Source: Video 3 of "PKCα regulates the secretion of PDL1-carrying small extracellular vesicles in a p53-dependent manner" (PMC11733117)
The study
The authors use live imaging of fluorescent reporters in cultured human non-small cell lung cancer cells to study how vesicles carrying PD-L1 are released, and compare PD-L1 with standard small-vesicle markers (CD63, CD81, CD9).

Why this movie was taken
It is the CD63 example in that comparison. H1299 cells express CD63 tagged with pHluorin, a pH-sensitive fluorescent protein that is dim in the acidic lumen of multivesicular bodies and bright at neutral pH, such as outside the cell. It is shown in greyscale, in a single panel. No drug or stimulus is stated for this movie. Live-cell fluorescence microscopy, 60x or 100x objective, room temperature. The printed clock runs from 00:00 to 03:00, read as min:s, which over 91 frames is about 2 s per frame; playback is 12 times normal speed. No scale bar is visible in the first and last frames.

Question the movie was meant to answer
Does CD63-pHluorin signal change at individual spots over time, and if so where, how often and for how long?

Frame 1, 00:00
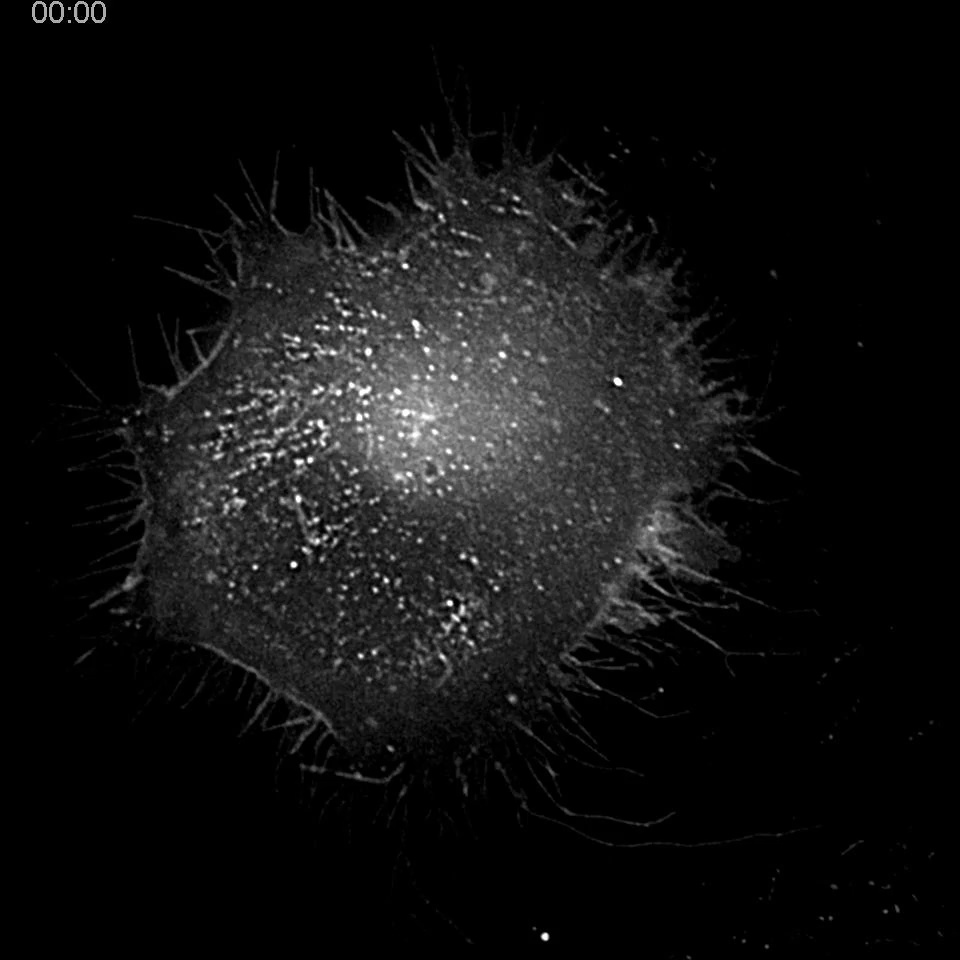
This H1299 lung cancer cell carries CD63, a tetraspanin concentrated in late endosomes and multivesicular bodies, fused to pHluorin. The multivesicular body buds small vesicles into its acidic lumen, where the reporter is quenched. When its outer membrane fuses with the plasma membrane, the lumen neutralises within a fraction of a second and the vesicles leave as exosomes. In other cells, such fusion appears as an abrupt flash at one spot, which fades over seconds to minutes as CD63 spreads in the membrane, vesicles drift off, or the protein is taken back and re-acidified. The movie asks where and how often such flashes occur in an unstimulated cell, and how long they last.

At the start, the cell is well spread, and CD63 already at its surface outlines the plasma membrane, including many filopodia and probably retraction fibres. Hundreds of puncta dot the cell, many in short rows on one side, perhaps following cytoskeletal tracks or adhesions. They could be recent fusion sites, vesicles held at the surface, CD63 clusters or weakly acidic endosomes; a few are much brighter, but one frame cannot show when they lit up. The central haze probably reflects cell thickness and CD63 in neutral compartments. Specks beyond the edge may be shed membrane or deposited vesicles.

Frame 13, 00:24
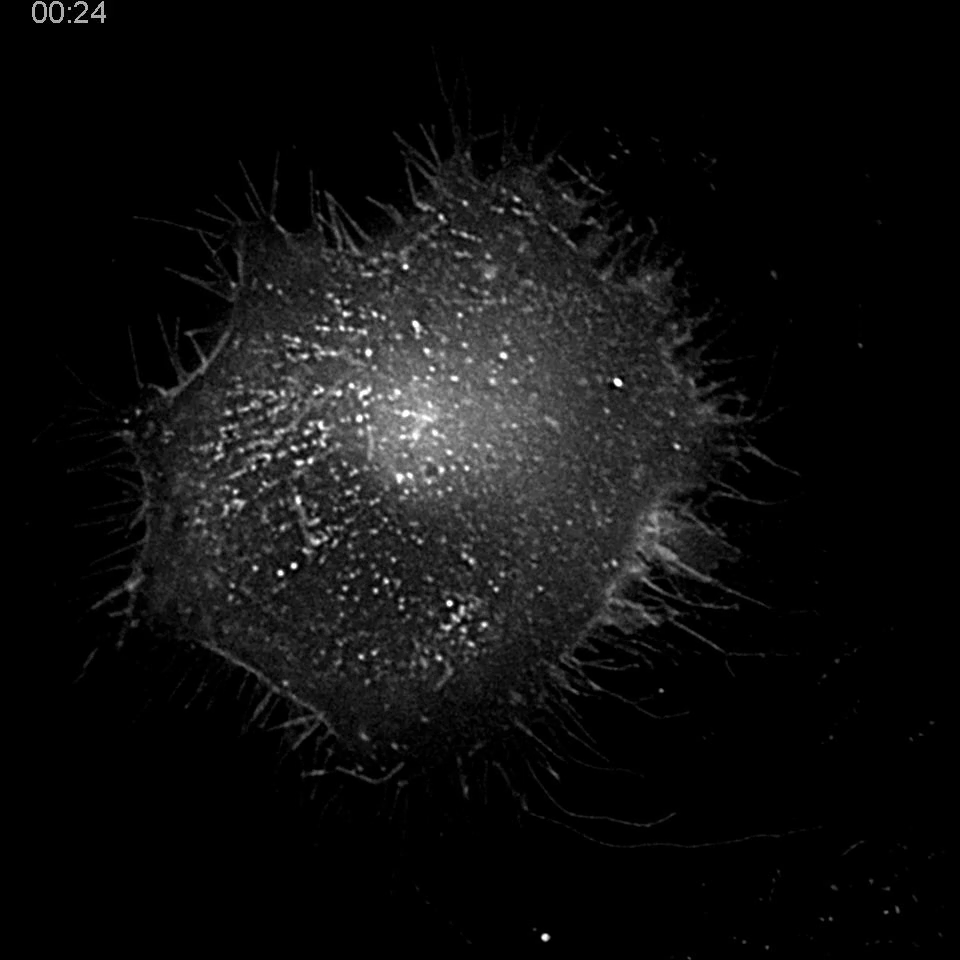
One compartment has probably just fused with the plasma membrane. Beside a spot that was already bright in the lower-left part of the cell, a second compact CD63 punctum lights up between 00:20 and 00:24, with no comparably bright spot approaching it beforehand. Abrupt brightening in place is what pHluorin should do when an acidic lumen opens to the medium. A vesicle moving into focus could look similar, so how the signal decays will help decide.

The bright spots present at the start have hardly faded or moved in 24 s. If they mark earlier fusions, CD63 there is being retained, perhaps on vesicles still tethered at the site; they could equally be stable neutral compartments. The rows of puncta also hold their positions, so most are not moving freely or flashing, which favours anchored CD63 clusters or surface-held vesicles over a burst of secretion. Filopodia shift only slightly while the cell body stays spread. So far, clear switching-on is rare and local.

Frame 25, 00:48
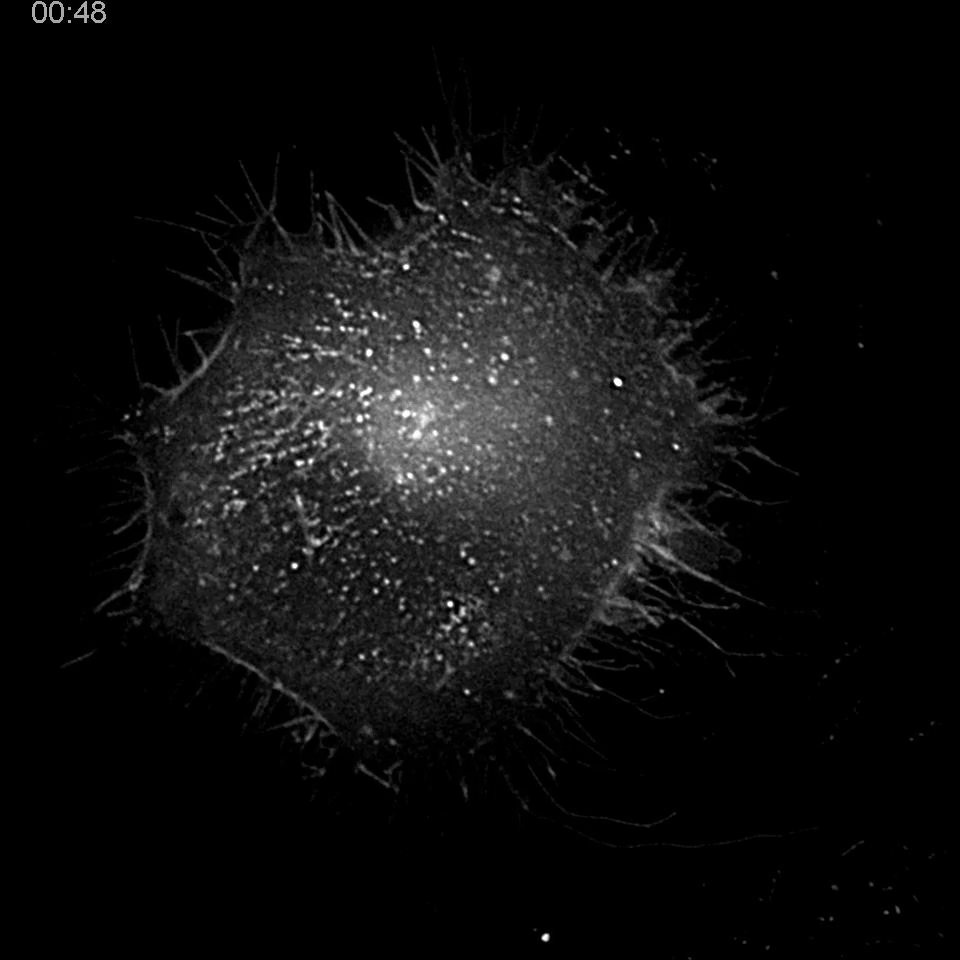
The flash of 00:24 now behaves like a fusion, while two newer bright spots behave more like moving compartments. The lower-left punctum has stayed exactly in place and faded steadily, with a half-life of about 17 s and background brightness by about 00:48, while the long-lived spot beside it is unchanged. Loss in place beside a sharp neighbour fits CD63 dispersing, vesicles leaving or slow re-acidification, and argues against a change of focus.

On the right side, inside the margin, a compact CD63 punctum appears at 00:38, is fully bright by 00:40 and keeps its brightness through 00:48 while drifting several times its own shift-free neighbours' movement. Its outer neighbour was already bright at 00:00, so it is not a new event. Near the lower margin another bright spot appears at about 00:42 and steps outward from frame to frame. Steady brightness during movement favours neutral, probably endosomal, carriers entering the focal plane over compartments opening to the medium.

Short linear structures near the cell centre rearrange, probably mobile endosomal tubules, and several lower-left filopodia bend or retract while the body stays spread.

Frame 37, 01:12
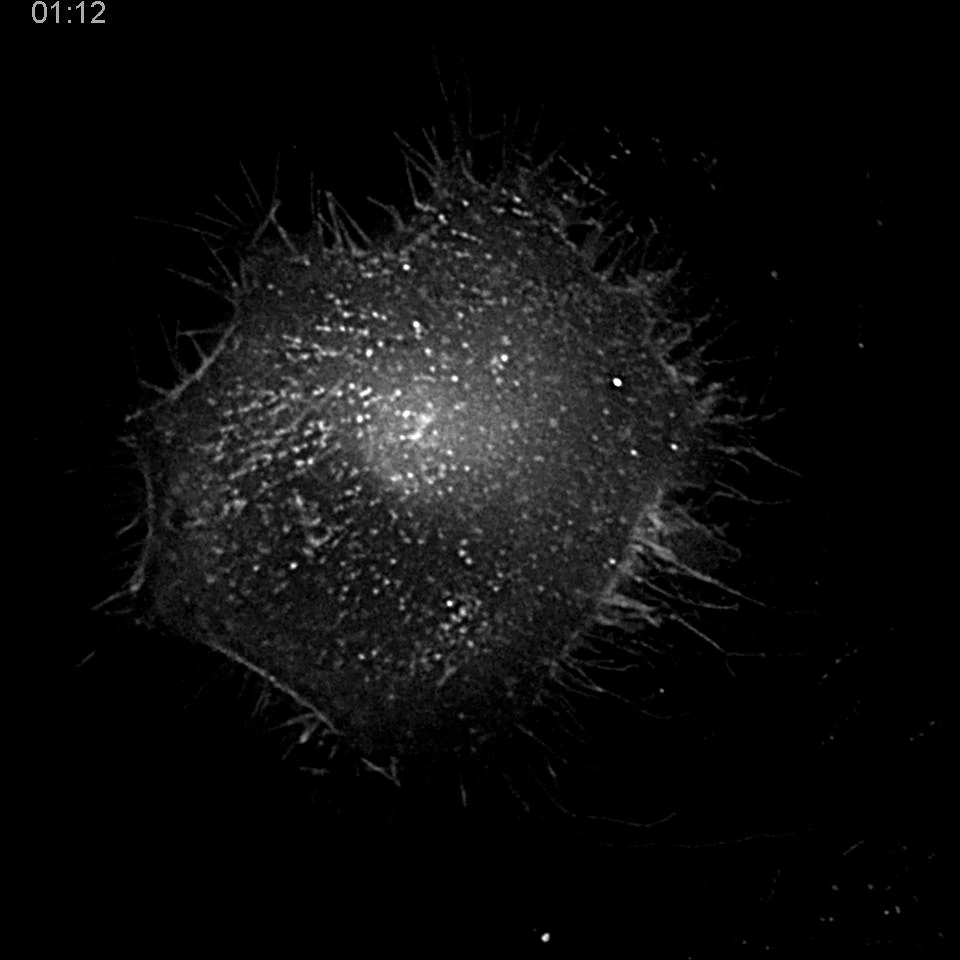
No new fixed CD63 flash stands out in this interval; the cell mainly moves compartments that are already bright. The spot near the lower margin travels outward until 00:58, covering roughly an eighth of the cell's width in 16 s at nearly constant brightness, and is gone at 01:00. Such directed movement suggests a neutral carrier transported toward the margin, probably on microtubules. Its abrupt loss could be departure from the focal plane, re-acidification or fusion at the end of the run; the movie cannot separate these.

The two puncta inside the right margin persist. The outer one has been bright since the start, and the inner one drifts slightly inward without fading over half a minute. Neither shows the steady decay seen after 00:24, so both are better read as neutral compartments or surface-held vesicles than as fresh fusions.

The brightest spot on that side has barely changed since the start, which favours a stable vesicle cluster or neutral compartment. Near the cell centre, CD63 structures regroup into a branched shape, probably endosomes moving or tubulating rather than secreting. The rows of puncta remain anchored, while some lower-left filopodia shift or shorten.

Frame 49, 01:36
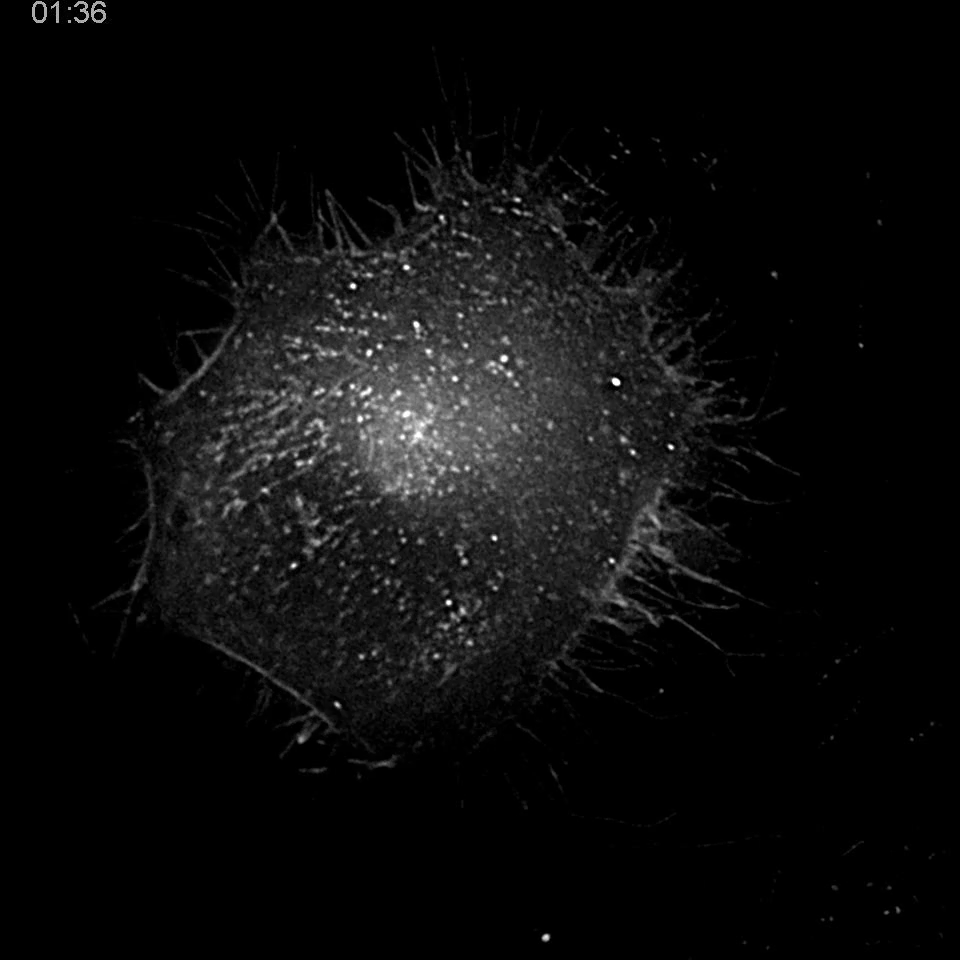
Two compartments probably open to the medium in this interval, each at a fixed site. At 01:24 a CD63 punctum lights up within one frame in the crowded region above the cell centre, then fades in place to half within about 7 s. At 01:36 a brighter one appears just below the cell centre, where nothing stood 2 s earlier. Onset in a single step at one place is what an acidic lumen meeting the medium should produce, though the second has not yet had time to show its decay.

Three other bright spots are moving, so they are weaker candidates. The upper-left punctum is already bright among the rows by 01:26 and has travelled toward the margin to its present place. The spot close to the lower-left edge appears at 01:34 and shifts between frames. The one beside a stable punctum near the top margin changes place and shape before it is lost by 01:36. These are probably neutral endosomal carriers passing through focus.

The two puncta inside the right margin persist without fading. The branched central endosomes keep rearranging, and lower-left filopodia swing, while the anchored rows largely stay put.

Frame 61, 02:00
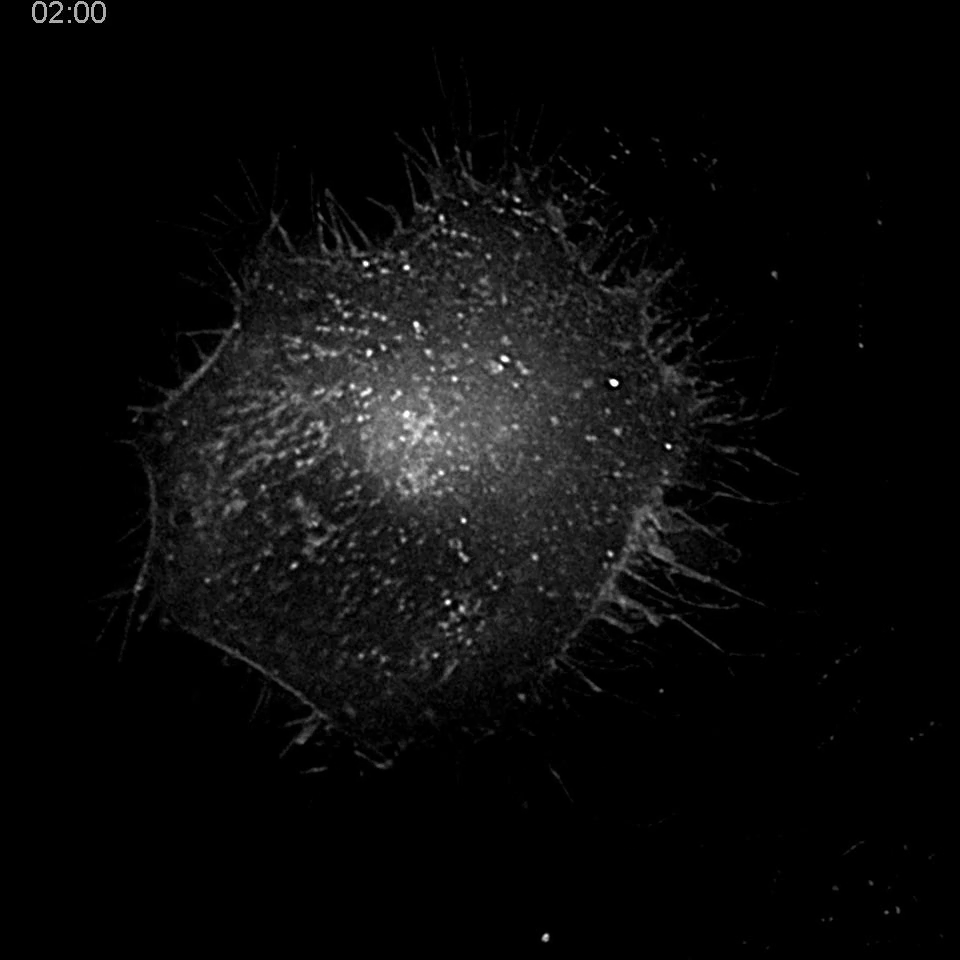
Fixed CD63 flashes are now more frequent, and they fade in the way fusion predicts. The punctum below the cell centre stays in place and dims smoothly, with a half-life of about 10 s. A second lights up at 01:40 on the left of the lower cell body and halves in about 5 s. A third, fainter one appears at 01:50 just inside the lower-right margin and halves in about 8 s, and a fourth appears below the centre at 02:00, apart from the first. Each rises within one 2 s step and does not travel, so a multivesicular body opening to the medium, with CD63 then dispersing or vesicles leaving, is the best reading. They are separate sites, with no sign of one triggering another.

Other spots behave differently. Near the top margin a bright one is present only at 01:40, absent 2 s before and after, and leaves no fading remnant; a carrier crossing focus is as likely as a fusion. The spot near the lower-left edge keeps shifting until it is lost after 01:48. The upper-left punctum barely moves until about 01:48, then travels toward the margin while staying bright, and the inner right-margin punctum moves inward at about 01:50 and dims. These are probably mobile neutral compartments. Central endosomes keep remodelling.

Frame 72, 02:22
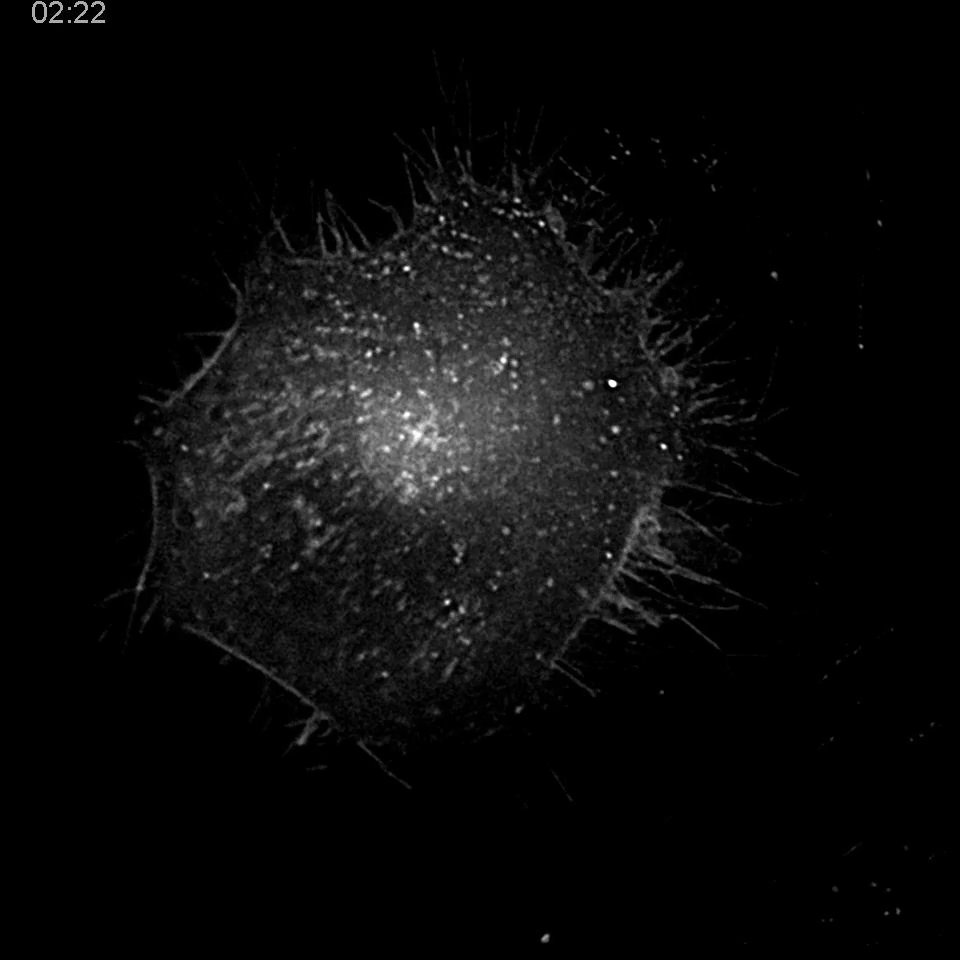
Two fixed CD63 sites are losing their signal within seconds, as expected after fusion. The punctum below the centre, lit at 02:00, is at about half brightness 4 s later and sinks smoothly toward background by about 02:12 without moving. At 02:04 another lights up in one step at the left of the crowded perinuclear region and halves in about 9 s. Gradual fading in place fits CD63 dispersal or vesicle release better than a carrier crossing focus. In HeLa cells, CD63-pHluorin fusion signals lasted about 107 s on average, against 1–2 s for secretory-vesicle reporters [PMC5839777]; these lie in between.

The two puncta that become prominent by 02:12, inside the right and upper-right margins, brighten gradually over several frames and still hold their brightness at 02:22. The right-hand one lies where a dim, mobile compartment has stood since about 01:52. Slow brightening favours neutralising or refocusing compartments over fusion.

The left-hand punctum of the upper-left pair, the one that travelled there, vanishes within one frame between 02:20 and 02:22 while its neighbour persists. A carrier leaving focus or fusing would both fit. The compartment above the centre dims while its satellites regroup, and at the lower edge a process straightens outward.

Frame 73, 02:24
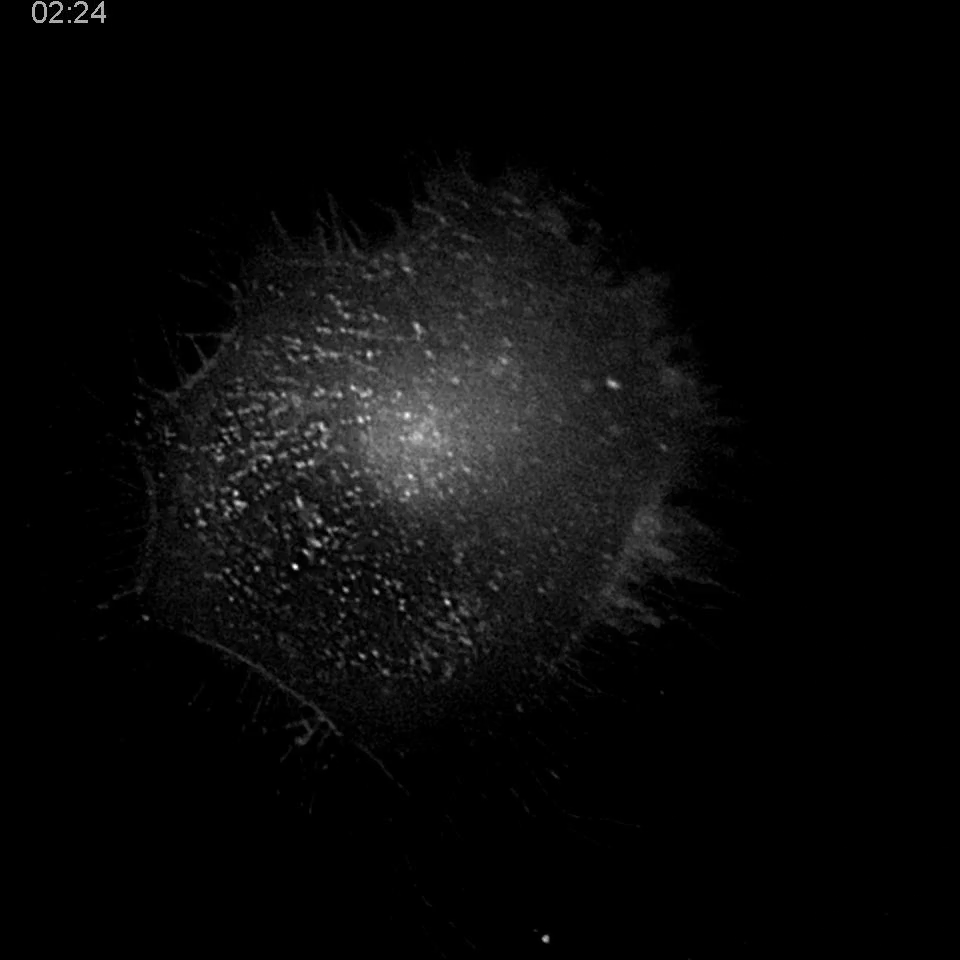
The cell has probably not changed its secretion in these 2 s; the focal plane has shifted or tilted. CD63 on the right-hand margin, its filopodia and the puncta inside it blur together, and even small deposits outside the cell vanish, which no cellular process would do at once. The puncta near the right and upper-right margins therefore cannot be scored as having ended here, and the crowd of sharp puncta on the lower-left side is not a burst of fusion. The brightest there is the long-lived lower-left spot, which had seemed to fade over the last minute.

The new plane does inform the anatomy. CD63 on the left side had softened from puncta into short streaks since the start, while the right side stayed sharp, so a slow focal drift was at work. Now it resolves into separate puncta again, favouring discrete clusters or vesicles, perhaps near the adherent surface, over tubules. The long, fine processes beyond the lower edge, probably filopodia or retraction fibres, are seen again, so their earlier loss was not simply retraction. The long-lived bright spot on the right dims and smears in place, showing how strongly focus alone alters signal; earlier isolated flashes among sharp neighbours remain better fusion candidates.

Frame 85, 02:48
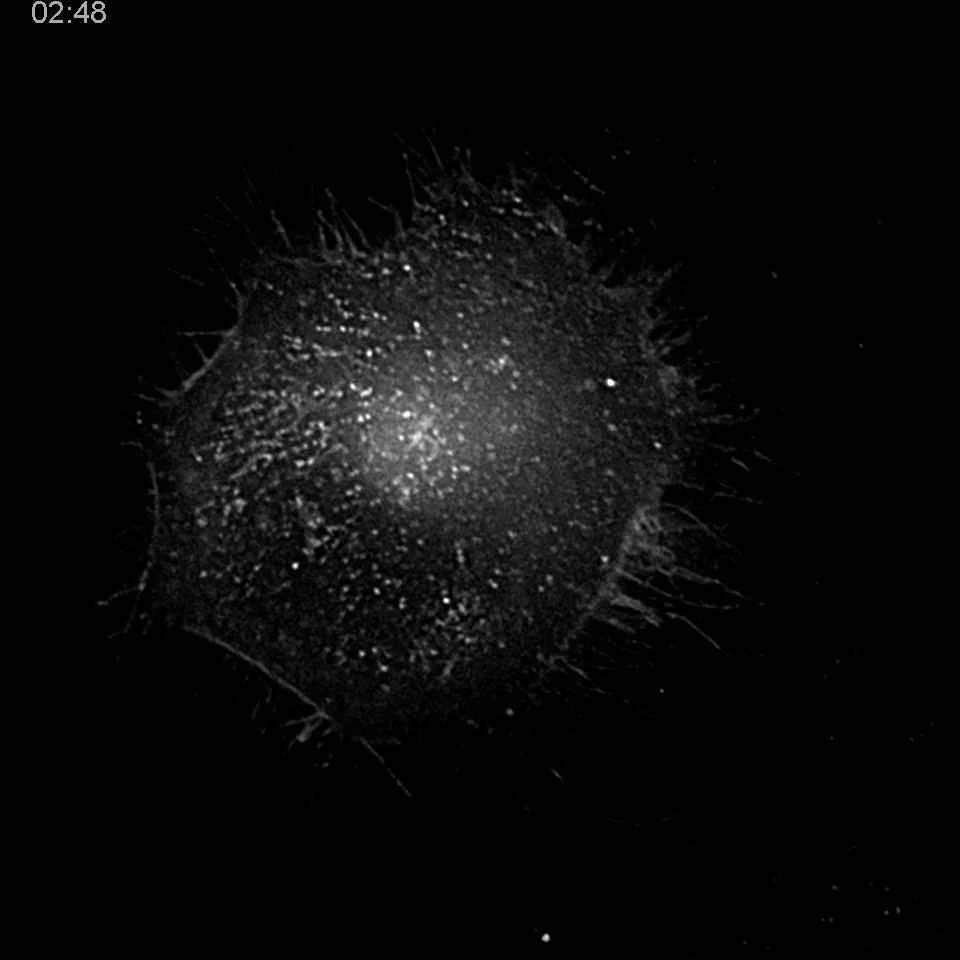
The cell was still intact and working as before: the image flips between the old and new focal planes until about 02:30, then settles with the left side sharp and the right side partly recovered. The filopodia, puncta and deposits on the right reappear whenever the old plane returns, so none had been lost. The long-lived bright spot there also regains its compact shape, so its CD63 had not dispersed, which supports a stable vesicle cluster or neutral compartment. The brightest lower-left punctum dims and brightens with each flip, so its apparent brightening at 02:24 was focus alone.

No new fixed flash with a clear decay follows. Just inside the lower-right margin, beside the dense filopodia, a punctum brightens at 02:40 and looks briefly double, but one had stood at that place for more than a minute before the focal shift and was still dimly visible at 02:36. A neighbour joining it, or a partial return to focus, explains this better than fusion of a new compartment. It stays visible through 02:48.

The branched central endosomes and the rows of puncta persist. Secretion looks quiet here, although weak events on the right could be missed in the settled plane.

